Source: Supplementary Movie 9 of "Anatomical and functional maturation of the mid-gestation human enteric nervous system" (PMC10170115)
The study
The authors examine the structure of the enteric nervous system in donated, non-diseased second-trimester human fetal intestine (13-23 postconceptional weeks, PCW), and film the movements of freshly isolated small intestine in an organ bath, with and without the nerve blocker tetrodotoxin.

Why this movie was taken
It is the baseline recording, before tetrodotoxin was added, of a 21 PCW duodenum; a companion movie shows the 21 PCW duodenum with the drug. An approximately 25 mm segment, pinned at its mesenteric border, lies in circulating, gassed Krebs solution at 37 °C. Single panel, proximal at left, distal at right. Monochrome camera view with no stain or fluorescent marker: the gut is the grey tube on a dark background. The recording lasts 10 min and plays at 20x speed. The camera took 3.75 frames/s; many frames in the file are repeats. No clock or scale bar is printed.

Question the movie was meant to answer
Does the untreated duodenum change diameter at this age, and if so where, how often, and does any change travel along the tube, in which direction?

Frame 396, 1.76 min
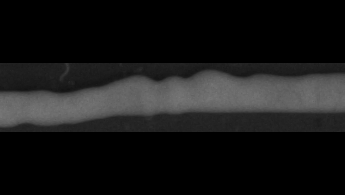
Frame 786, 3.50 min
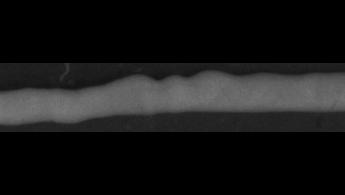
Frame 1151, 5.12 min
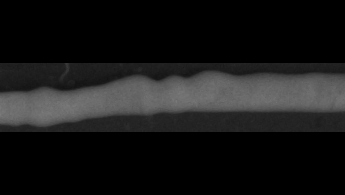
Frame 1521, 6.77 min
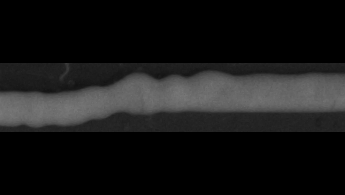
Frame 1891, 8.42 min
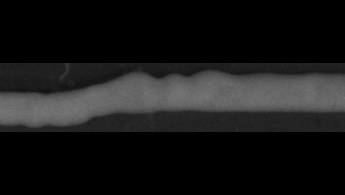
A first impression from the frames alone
The bulge fills over minutes and collapses in two beats, suggesting a threshold switch in circular muscle tone. Seen: the free border at this site rises gradually from about 2 min, stays high between about 4 and 5.8 min, then drops in two abrupt steps near 5.87 and 6.06 min. Contact sheets show both borders drawing in, so this is a diameter change. Notes record that the bulge swelled each time the neighbouring ring closed. Inference: slow filling and fast collapse resemble a relaxation oscillator, in which a relaxed pouch is loaded beat by beat until stretch or loss of inhibition lets it fire. Known: stretch can excite intestinal muscle directly and through enteric reflexes. A collapse triggered without stretch, by spontaneous release from inhibitory nerve tone, would look the same. Only one complete cycle is seen.

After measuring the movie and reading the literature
Fetal gut bulge narrows as rhythmic contractions begin
In one recording of a 21-week human fetal duodenum, a short stretch of gut widened for about a minute and a half beside a rhythmically closing ring, then narrowed abruptly as five rhythmic contractions began on it; no fixed trigger width was seen, but what set it off is untested.

Two tests that a strong explanation needs came out against it or could not be run. The collapse beats share the neighbouring ring's period but arrive a quarter cycle late, no closer than chance (p = 0.52; 3 of 7 hand-overs in phase). No pressure or drug was applied during the cycle, so passive filling cannot be told from active relaxation.

What is seen is one event in one specimen. A short piece of the duodenum widened from 31 to 38 px between 3.5 and 5.1 min, with a single-frame peak of 39.6 px, then narrowed slowly for about 50 s. At 5.85 and 6.06 min both borders drew in and diameter fell from 36.5 to 28.6 px with a partial recovery between. Noise is 0.16 px. The apparent filling from 2 to 3.5 min is displacement of the tube: both borders rose and diameter did not.

The two steps are the first two of five contractions at that place. The three contraction trains at the site began from about 33, 37 and 32 px, and the highest width triggered none. This speaks against one fixed trigger width, but three onsets cannot exclude a variable one. During collapse the neighbours gained 75-97% of the estimated volume lost, unlike all 83 placebo intervals; over a longer interval the match drops to 31-68%, and during filling it is 24-46%. I favour a pouch of displaced contents that narrows when rhythmic contractions start there, at about 65%.

Among five other movies, the shape is clear in the 21-week jejunum (3 events, none when time is reversed) and, by inspection and pixel count, in the 14-week duodenum. Gut widened before its first contraction in 212 of 360 columns at 14 weeks (placebo 10%) and 41 of 60 in the jejunum (25%), but in only 18 of 86 in this movie (29%); columns are not independent. The same-age movie with tetrodotoxin has no event, though the detector recovers 53 of 60 injected ones. That leaves a role for nerves open at this age, even if the 14-week case suggests they are not always needed.

The source paper's map of this movie appears to end near 4.25 min, before the peak and collapse, and the passages read do not discuss it. In adult mouse intestine the fill-to-threshold idea was tested by perfusion and no simple diameter threshold was found. What is left as new is a single local example in human fetal duodenum, cause untested.

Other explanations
Fixed-width stretch trigger / relaxation oscillator (about 8%). For: the bulge was wide before onset. Against: three onset widths differ (33.2, 37.0, 31.9 px), the higher peak did not trigger, width was falling beforehand. Only three onsets at one site, so a variable threshold is not excluded.
Stretch as a helper (about 25%, can coexist with the best explanation). For: widening precedes contraction above placebo in 4 movies. Against: displaced contents alone predict this; main movie 18/86, below placebo 29%; M10 0/4.
Inhibitory nerve tone widens the site and its release starts the train (about 25%, can coexist). For: the same-age TTX movie has 0 events although injected events are recovered in 53/60 trials, as expected if nerves are needed at this age. Against: one TTX movie full of contractions, so quiet sites that could fill are few; M8 with TTX has 1 event; 14 PCW tissue, in which the paper finds TTX-insensitive patterns, shows the shape. No nitric oxide test.
Bending, rotation, focus (under 5% for the collapse; shown for the 1.9-3.5 min border rise): both borders move in.
Splicing or repeats (under 2%): no identical consecutive kept frames.

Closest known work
PMC7817771 (opened passages), nearest: perfused adult mouse small intestine. It raises the same fill-to-threshold idea, tests it by perfusion rate, and reports 'no simple diameter threshold'; clusters depend on distension but are not evoked by a distension reflex. Same: widening in gaps, narrowing with rhythmic contractions. Differs: whole-segment averages, repeated cycles, drugs and perfusion.
PMC3622892 (opened passages): rabbit colon; separates passive dilatation (pressure transmitted from another site) from active relaxation using pressure. Same candidate mechanism; differs by having pressure.
PMC11363105 (opened passages): E18.5 mouse duodenum; TTX-sensitive alternation of contraction frequency, and stretch raises calcium in enteric neurons. No pouch cycle in the passages read.
PMC5319669 (opened by word search only): chick embryo gut motility; no match for dilation, bulge or volume words.
PMC3997013 and PMC3989585: seen in search only, not opened.
Left as new: one local pouch event in unperfused human fetal duodenum, with unequal onset widths.

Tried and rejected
My earlier claim that the collapse beats were scheduled beats of the ring: dropped, p = 0.52 by phase, 3 of 7 hand-overs in phase. My earlier 97% volume match: one window choice; range 75-97% on a short interval, 31-68% on a longer one. First detector missed the known event and was relaxed until it found it, so the main-movie count is not an independent detection. Time reversal shows M4 and M5 event counts are weakly specific. Pre-onset widening fails in the main movie (18/86 against 29% placebo) and in M10 (0/4). High-passed volume correlation gave nan. A 9.4-9.8/min border movement was not pursued, since bath or pump motion could cause it.

